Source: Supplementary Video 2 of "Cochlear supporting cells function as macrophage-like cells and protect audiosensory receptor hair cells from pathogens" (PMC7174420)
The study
The authors culture cochlear sensory epithelium isolated from postnatal day 2 mice, expose it to viruses, bacteria or microbial molecules, and test how the sensory hair cells (HCs) and the surrounding non-sensory cells respond. The non-sensory cells are supporting cells and greater epithelial ridge cells (GERCs). Lateral wall tissue, including the stria vascularis, is not in the explant.

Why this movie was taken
It is the later of two live recordings of explants infected with Theiler's murine encephalomyelitis virus (TMEV, an RNA virus), and covers 14 to 21 h after infection. The genotype is not stated for this movie, but is probably wild-type ICR. Leica SP8 confocal, 63x oil objective, 488 nm laser, one image every 5 min, 37 °C, 5% CO2. One greyscale panel; no fluorescent marker is described, and it looks like a transmitted-light image. A bracket in the first frame marks the HC layer; the GERC side is probably below it (inferred from the legend). No clock or scale bar is visible in the frames supplied.

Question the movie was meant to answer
What do the GERCs and the HC layer do during this period of infection, do cells change position or shape, and if so where and when?

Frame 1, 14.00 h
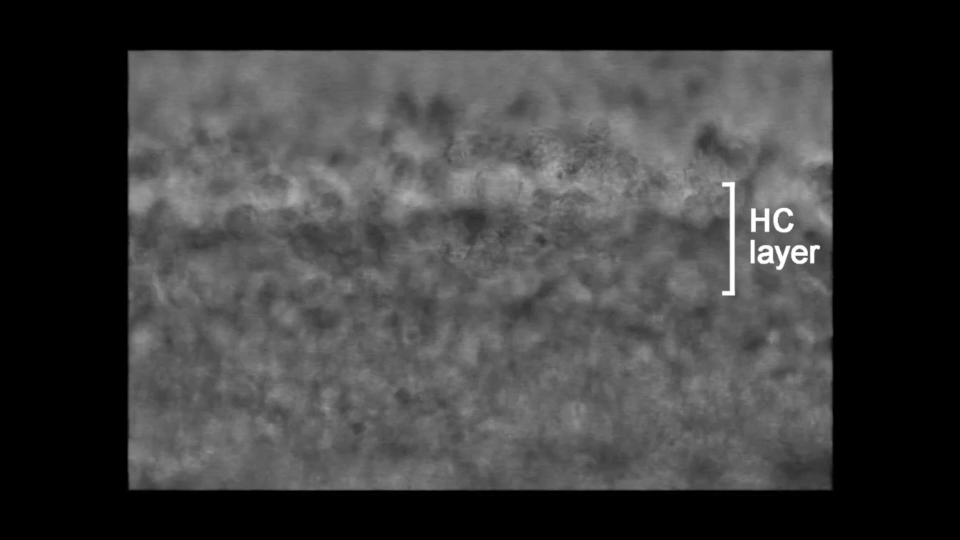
The cochlear sensory epithelium turns sound into nerve signals: hair cells (HCs) deflect their stereocilia and open mechanotransduction channels, while supporting cells hold them in place, seal the apical surface and buffer ions. At postnatal day 2 the tissue is still maturing, and on its medial side lies the greater epithelial ridge, a thick field of columnar cells (GERCs) that in normal development is largely remodelled away before hearing begins. Mammalian HCs are not replaced once the organ matures, so how their neighbours handle a virus matters. TMEV, a picornavirus, replicates in the cytoplasm, and MDA5 senses picornavirus RNA and triggers interferon (PMC6194174). In similar explants given TMEV, supporting cells were infected by 9 h and GERCs by about 16 h, while few HCs were infected (PMC8629241). The movie asks whether the GERCs stay put, change shape or move toward the HCs.

At this point the HC layer still runs across the explant as a continuous band, and the presumed GERC side below it is a closely packed, mottled sheet without obvious gaps. The band is probably already damaged: in the preceding recording, which matches this field, the stereocilia highlighted at 9 h were no longer marked after about 12 h. Rounded bodies and granular material along the band's outer edge may be stressed or shed supporting cells, or dissection damage. Unlabelled contrast cannot show which cells are infected, and one frame cannot show movement.

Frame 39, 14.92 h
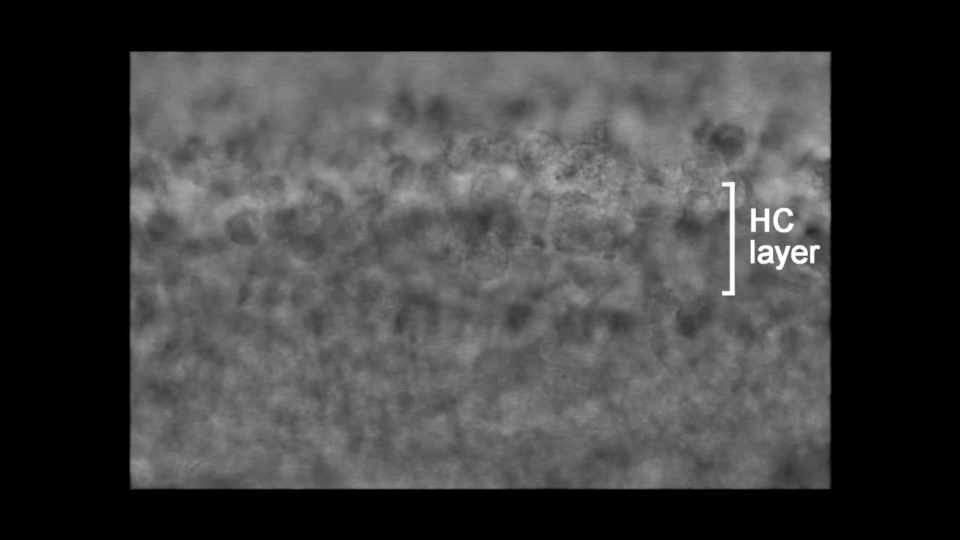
The epithelium is still cohesive, but cells along both edges of the HC layer now look rounder and more separate. On the outer side, one irregular dark cell becomes a compact sphere, mostly between 14.46 and 14.61 h, and by 14.92 h neighbouring bodies in the granular cluster have clear circular outlines. Rounding like this suggests loss of cortical tension balance or adhesion. Picornaviruses cause it in other cells, but culture stress or dissection damage could do the same.

At the inner border, where the HC layer meets the presumed GERCs, a broken row of dark bodies emerges from about 14.3 h and persists. These may be border GERCs or supporting cells changing shape, or cells shifting in depth. Because fine texture in the GERC sheet softens as the band's outlines sharpen, a change in focus or tissue height probably contributes. The sheet shows no gap or clear sideways advance toward the HCs, so migration is not yet established.

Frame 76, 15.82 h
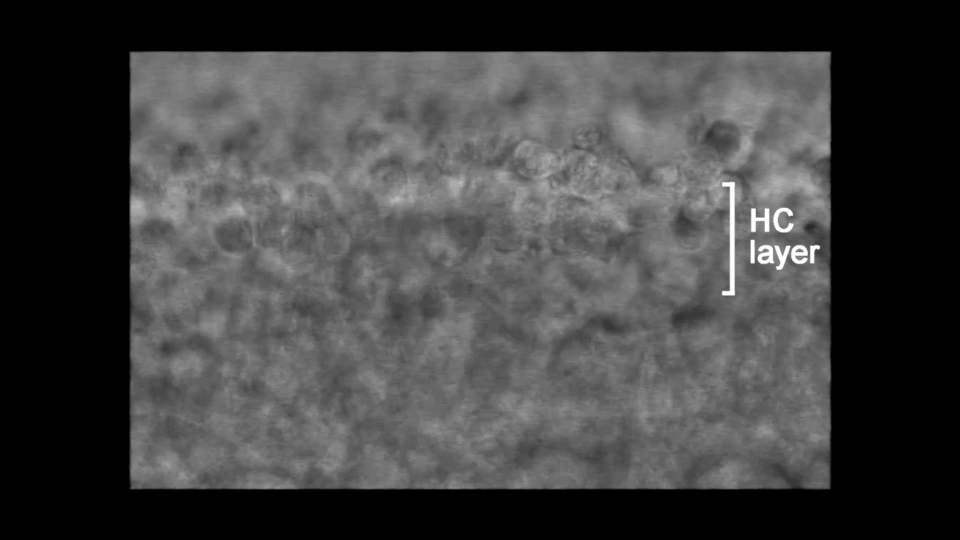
The GERC sheet is starting to change its surface relief, more than its position. Curved dark edges appear within it and beside the HC layer: one begins at about 15.2 h and sharpens by 15.4-15.5 h, another is distinct by 15.7 h, and broader arcs show at the far GERC side by 15.8 h. They probably mark GERCs bulging or buckling, perhaps through actomyosin contraction or cell swelling. Texture across the sheet changes abruptly around 15.2 h, so refocusing may contribute, although the arcs persist afterwards. They do not advance steadily toward the HCs, so migration remains unproven.

Within the HC layer, the dark rounded cell keeps its place while its neighbours gain smooth, swollen-looking contours, and on the outer side one granular body becomes a clear sphere. Rounding thus continues without visible bursting; whether these are HCs or supporting cells is unknown. The row of dark bodies at the inner border has partly dissolved into these arcs, so it was less stable than I suggested.

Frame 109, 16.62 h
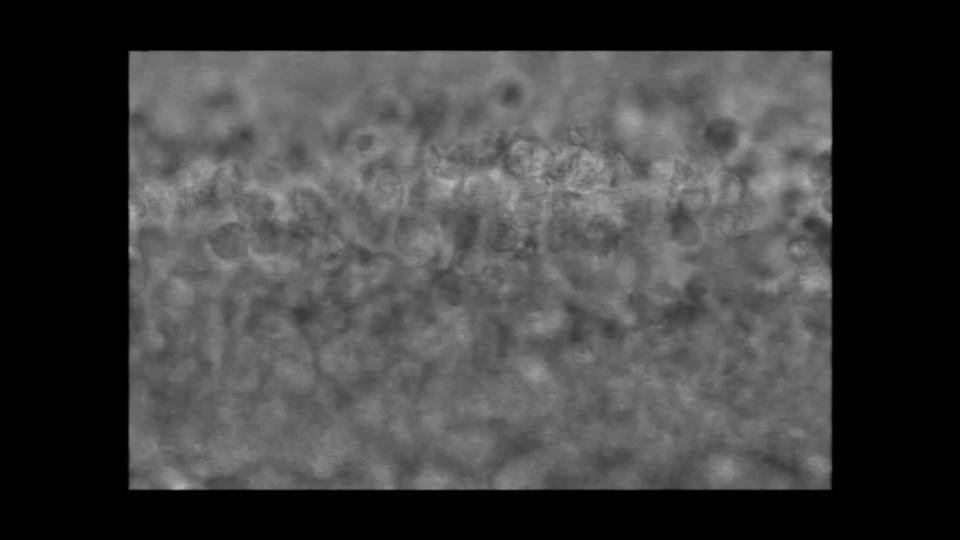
The GERC sheet is still being reshaped, now mostly next to the HC layer. Between about 16.1 and 16.24 h, a long curved boundary appears, running from the inner border into the sheet. It remains at 16.62 h beside smooth, pale, dome-like contours. GERCs or groups of them are probably bulging or sliding past one another as junctional tension changes. A shift in tissue height could also bring existing boundaries into focus, since fine texture softens late in the interval.

The dark arcs at the inner border soften and break up in part, but those at the far GERC side persist, so they probably mark a lasting ridge or edge there. No row of cells can be followed toward the HCs: tissue on both sides of the border shifts by only about a tenth of a cell diameter, with no consistent outward direction. Directed migration therefore remains unproven.

Within the HC layer, more cells have rounded outlines: a large, pale one sharpens from about 16.24 h, and the dark rounded cell gains a similar neighbour by 16.48 h. Both stay in place without visible bursting, so the band is altered but not dispersed.

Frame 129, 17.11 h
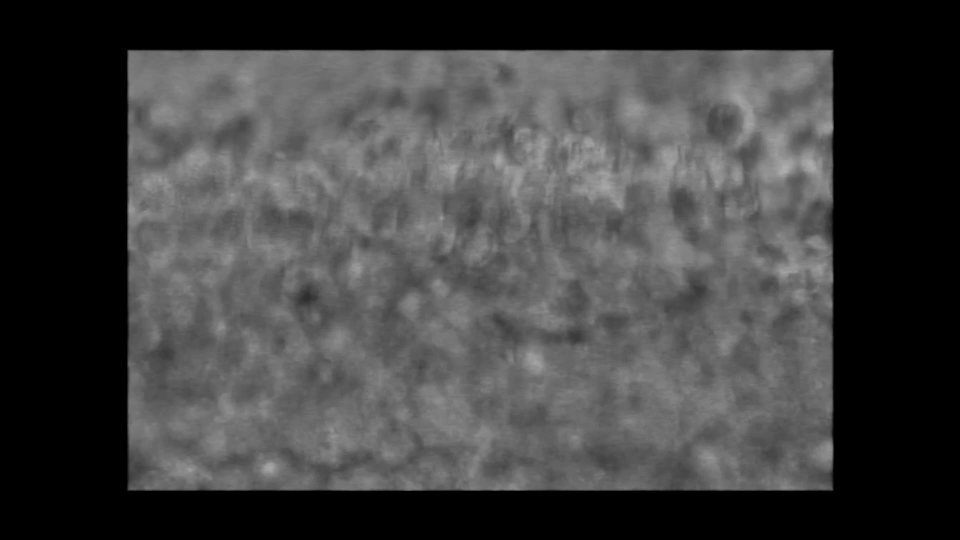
The HC layer starts to move outward, away from the GERC side, at about 16.87 h. By 17.11 h its outer part has shifted by about a third of a rounded cell's diameter, the inner border by less, and the far GERC side by about a tenth. A dark sphere beyond the outer edge travels the same way, which a mere change of optical section would not easily explain, and the lag on the GERC side argues against simple camera drift. In similar explants most supporting cells were lost by 16 h and GERCs were then becoming infected (PMC8629241), so weakened anchorage could let the band slide. Traction, pushing by neighbours or curling of the cut edge could also do it.

The tissue's height or tilt changes too. Between 16.70 and 16.80 h the rounded outlines in the HC layer and the fine texture of the GERC sheet soften together. From about 16.87 h narrow streaks run across the band, perhaps the sides of HCs or supporting-cell processes leaning over.

The long curved GERC boundary has faded, which weakens my suggestion that cells were sliding there. A short dark furrow-like line appears within the sheet by 16.94 h and persists, possibly a local fold. Border tissue follows the HC layer but lags behind it, so GERCs are not shown entering it, and the faded rounded cells cannot be counted as lost.

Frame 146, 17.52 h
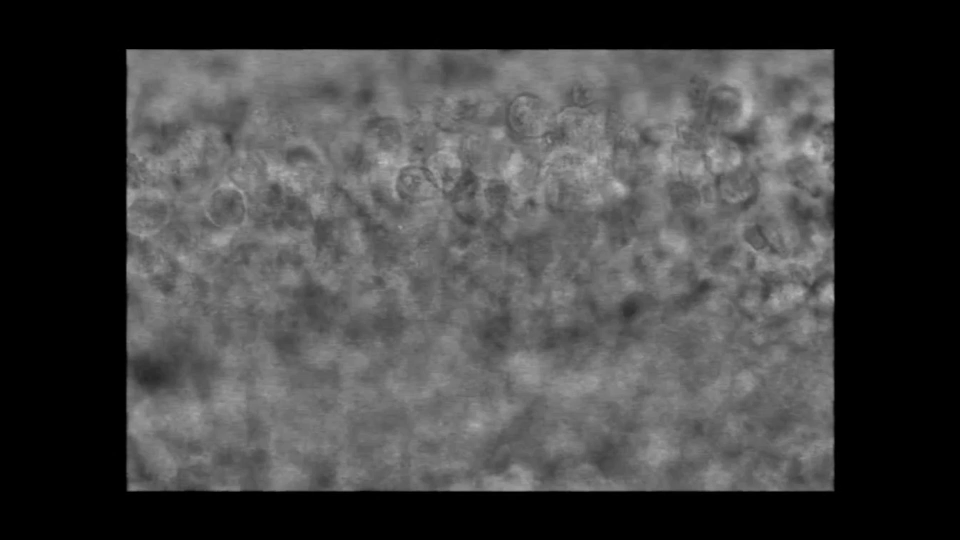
The HC layer keeps moving outward, by roughly another quarter to a third of a cell diameter, and rounded cells come back into view within it. The dark sphere beyond the outer edge moves with the band, while the GERC sheet shifts much less, so tissue between the two is probably being stretched or sheared.

The rounded cells' earlier fading came mainly from a change in the level being viewed, not from cell loss. Two faint circular profiles emerge in the band by 17.38-17.45 h. Between 17.45 and 17.52 h, round outlines sharpen along the whole layer, some enclosing a smaller nucleus-like body, while the cross-band streaks vanish. Such a sudden, widespread switch fits a jump in focus or tissue height better than many cells rounding at once. Some circles may be ordinary HC bodies seen end-on, which weakens rounding as evidence of viral damage. None visibly bursts.

In the GERC sheet, one patch darkens progressively from 17.26 h and persists through the switch, so it may be a local dip, fold or thickening. The furrow-like line softens from 17.26 h but stays in place, and by 17.52 h it lies in a longer oblique dark line reaching the inner border, perhaps a crease where the moving band meets the slower sheet. Border tissue shifts outward a little, but less than the HCs, so it is not catching up with them.

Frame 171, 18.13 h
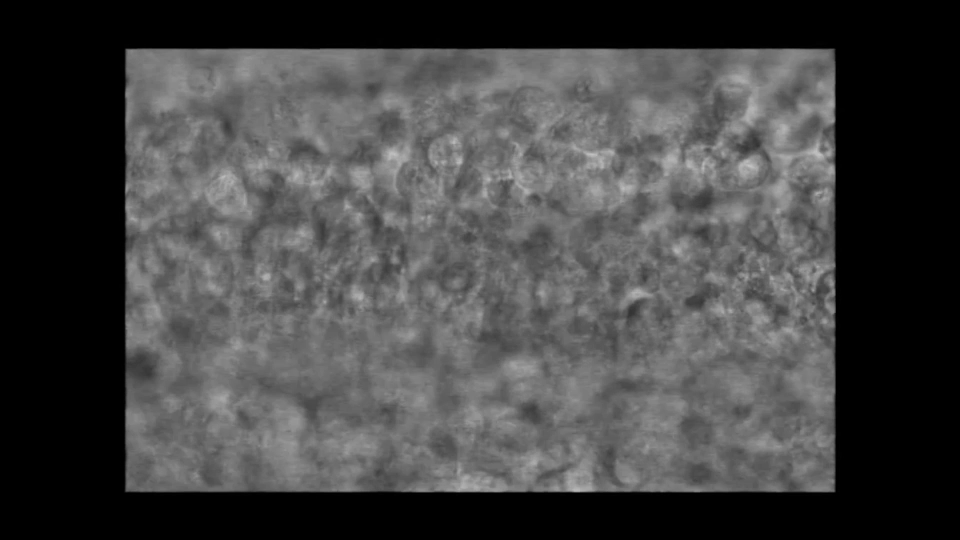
The tissue next to the HC layer is coming into view as a crowded, granular zone, so the border GERCs or supporting cells are probably rising, thickening or tilting. After little change until 17.62 h, coarse granular bodies appear along the inner border by 17.84 h. By 18.13 h they spread across much of it, while the farther GERC sheet stays soft. This unevenness suggests a local height change, though focus drift across a sloping tissue could do the same.

The outward movement of the HC layer slows but does not stop: rounded cells in it shift away from the GERC side by roughly a fifth of their diameter. The border tissue hardly moves. The granular zone is therefore not explained by GERCs advancing on the HCs at this level, and the band is drawing slightly away from the border.

Just inside the border, a ringed, cell-like profile emerges by 17.84 h and holds its place. In the HC layer, a pale, granular round cell sharpens and persists, while several earlier circles fade; neither bursting nor cell loss is shown. The dark GERC patch lightens and shrinks by 18.13 h, which weakens my reading of it as a developing fold.

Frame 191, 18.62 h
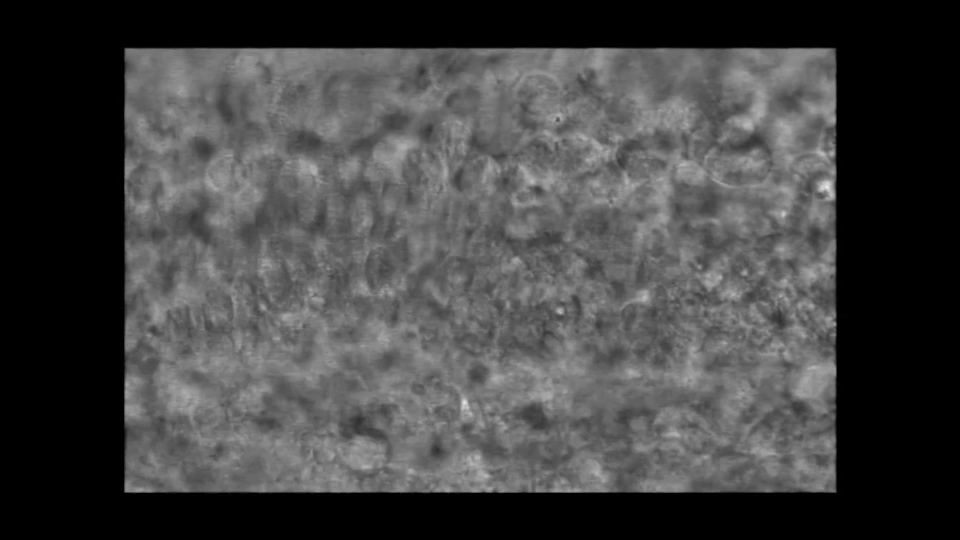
The HC layer speeds up again in its outward movement, shifting by about a fifth of a cell diameter, while the far GERC side stays put. Tissue height or tilt is changing at the same time and exposes ordered cell architecture that has survived at the inner border. Little changes until 18.30 h, then much of the texture switches by 18.38 h. Along one stretch of the border, short parallel dark streaks emerge and sharpen through 18.62 h. Their regular spacing suggests the sides or upper ends of a cell row, perhaps inner HCs or border cells, so this stretch has probably not broken up.

The granular zone now reaches farther into the GERC side, while rounded contours return in the farther sheet. As the tracked tissue does not move that way, this spread is better explained by a sloping tissue crossing the image plane. The ringed profile near the border nearly holds its place as the HC layer moves off, so the strip between them is widening.

In the HC layer, the pale granular cell gives way to cross-band streaks while other round outlines sharpen, including a large one on the outer side. With the viewed level changing, its loss cannot be called death, and none visibly bursts.

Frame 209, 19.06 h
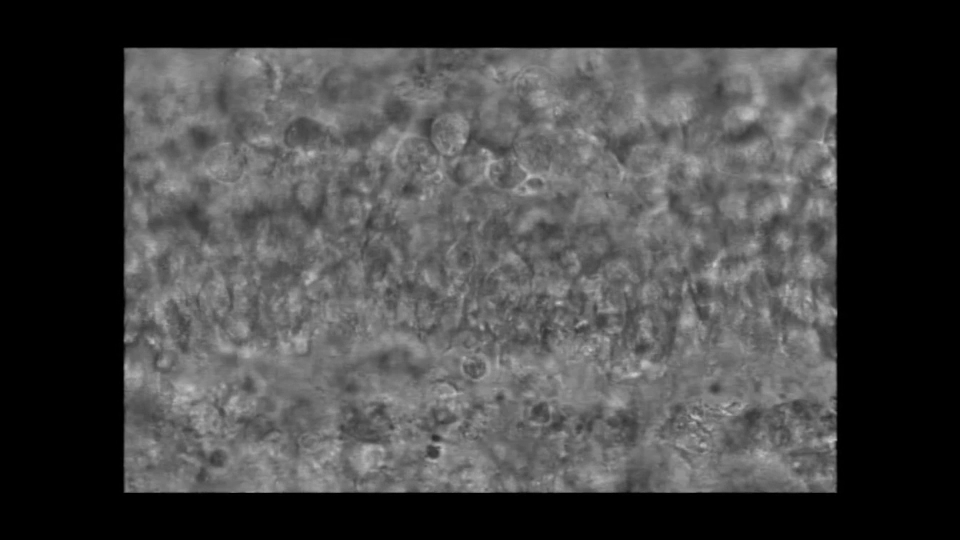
The border tissue now moves outward together with the HC layer. From 18.62 to 19.06 h the band shifts by nearly a quarter of a cell diameter and the inner border by slightly less, while bodies on the far GERC side stay fixed. This is the direction GERCs would take toward the HCs, but because the HCs move at least as far, the border cells do not overtake them at this level. Traction from the moving band or active GERC movement could both produce it.

Next to the HC layer, the tissue shows a more continuous row of elongated cells, probably GERCs or border supporting cells seen from the side. Cross-band streaks spread along the inner border from 18.69 h. By 18.98-19.06 h, narrow and tapered profiles replace much of the granular texture at one end. Stretching in the direction of movement could produce such shapes, but so could leaning columnar cells.

On the GERC side, a vague dark body sharpens in place into a ringed sphere between 18.84 and 19.06 h. It is probably a rounded or detached cell that was already there. A wrinkled patch in the farther sheet, visible from about 18.8 h, broadens and may be local folding.

At the HC layer's outer edge, a cluster of granular round cells sharpens, mainly after 18.91 h, while the large outline farther along fades. That exchange again favours tilt or focus change over bursting or cell loss.

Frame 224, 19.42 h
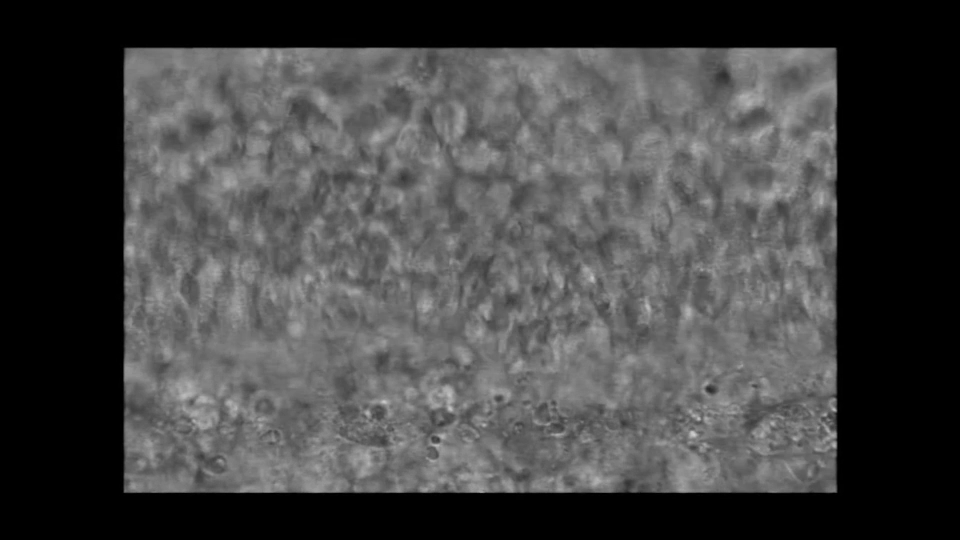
The outward movement quickens: by 19.42 h the HC layer has shifted by a further third of a cell diameter and the inner border by about a fifth, carrying the ringed profile there with it. Small bodies on the far GERC side do not move, so the epithelium is shearing or stretching across the near GERC zone, not drifting as a whole. The inner edge of the crowded tissue shifts the same way, leaving a wider smooth strip behind it. Border cells are thus moving toward the HCs' former position, but the HCs move farther, so entry among them is not shown.

Tilt or height also changes, and the view cuts through elongated cell sides across much of the HC layer. The granular round cells at its outer edge soften gradually from 19.10 h, while smooth, tapered profiles spread inward to the border, mainly after 19.30 h. These are probably HC and supporting-cell bodies seen lengthwise; lost outlines are not evidence of death.

On the GERC side, small round bodies and granular, cell-sized patches sharpen. One dark body becomes a compact, faceted cluster by 19.10 h, which looks like several smaller rounded pieces by 19.42 h. Blebbing or fragmentation of a dying GERC could do this, but so could debris passing through focus. The ringed sphere nearer the border loses its ring and becomes a pale spot displaced toward the HC layer, perhaps a loose body or a refraction effect.

The wrinkled patch now looks granular, which weakens my folding interpretation.

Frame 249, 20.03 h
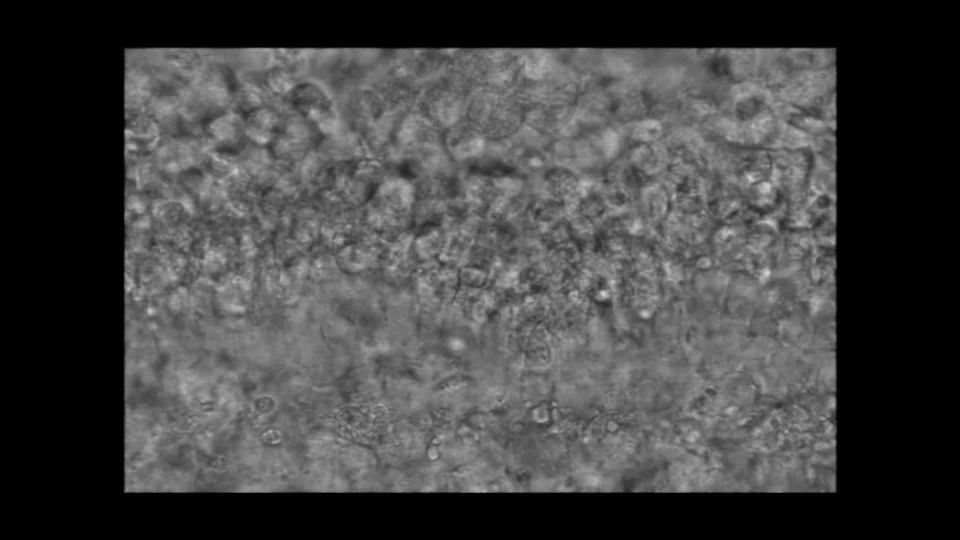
The outward movement finishes at about 19.8 h, after one more shift of roughly a fifth of a cell diameter; the tissue then holds still to 20.03 h. Since 16.62 h the middle of the HC layer has moved outward by about one and a half cell diameters, or half its own width, the inner border by nearly one diameter, and the far GERC side hardly at all. Tissue traced from the GERC side of the border now occupies the inner part of the strip the HC layer used to fill. In fixed explants infected GERCs lie on the HC layer by 20 h (PMC8629241), which fits this direction. Here, however, the HCs moved ahead of the border cells, so the displacement looks more like a shear of the whole epithelium, and overlap at another depth cannot be judged.

The HC layer and inner border now appear as crowded, granular, irregularly rounded cells. The elongated profiles weaken by 19.61 h, coarse granularity replaces much of them by 19.74 h, and outlines sharpen through 20.03 h. Infection-related vacuolation, blebbing or overlying GERCs could produce this texture, but so could a return to an earlier level: small GERC-side bodies switch from dark to pale centres while holding their places.

Dark slits within the band deepen by 19.74 h and persist beside bulging cells, perhaps as neighbours partly separate. Large, pale rounded cells emerge on the outer side without visible bursting. A granular lobe on the GERC side keeps its place as the border moves. The faceted cluster has lost its dark pieces, which weakens my fragmentation reading.

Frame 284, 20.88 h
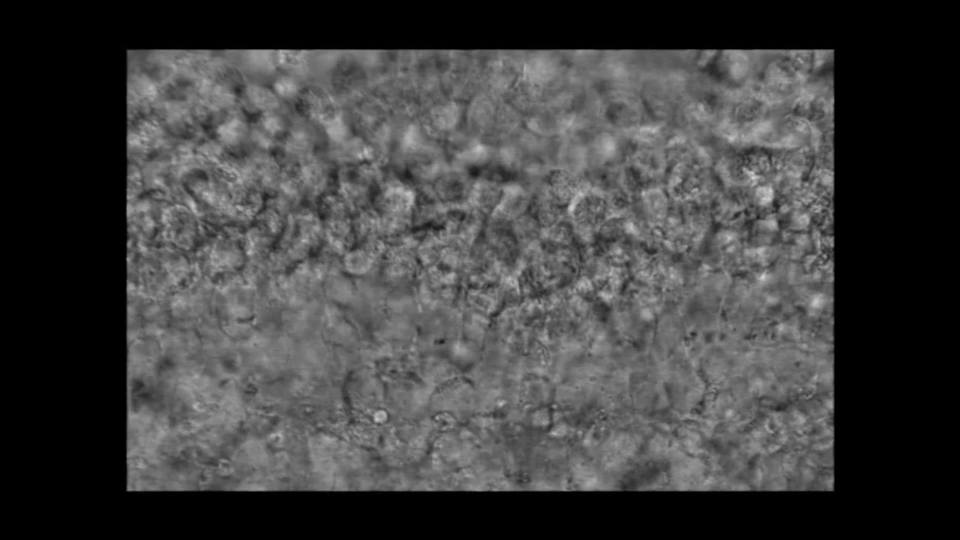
The epithelium has stopped moving outward and settles as a lumpy, crowded band. From 20.03 to 20.88 h the HC layer, border and GERC side keep the same spacing; a slight backward shift affects all of them alike, so it is drift of the whole view. The tissue may have reached a mechanical limit, or its cells may be losing motility or dying. In similar explants HC death starts by 16 h and is almost complete by 24 h (PMC8629241), but nothing here reports death.

From 20.32 h, granular, scalloped cell outlines emerge at one end of the band with dark clefts between them, and an oblique furrow appears at the inner border and persists. The slits stay in place. Their sharpening comes mainly with a focus change at about 20.2-20.47 h. The clefts then darken through 20.88 h, but dark features in the intact GERC sheet and outside the band darken to a similar degree, so this reflects rising image contrast and does not show cells pulling apart. Cells may have loosened, contracted or blebbed, as happens in other virus infections, but the scalloped shapes could also have been present before this level came into view.

The granular lobe on the GERC side fades in place, and the large outer cells soften without visible bursting. Faint cell boundaries now show in the GERC sheet, which keeps its continuity. No further GERC movement toward the HCs is visible.

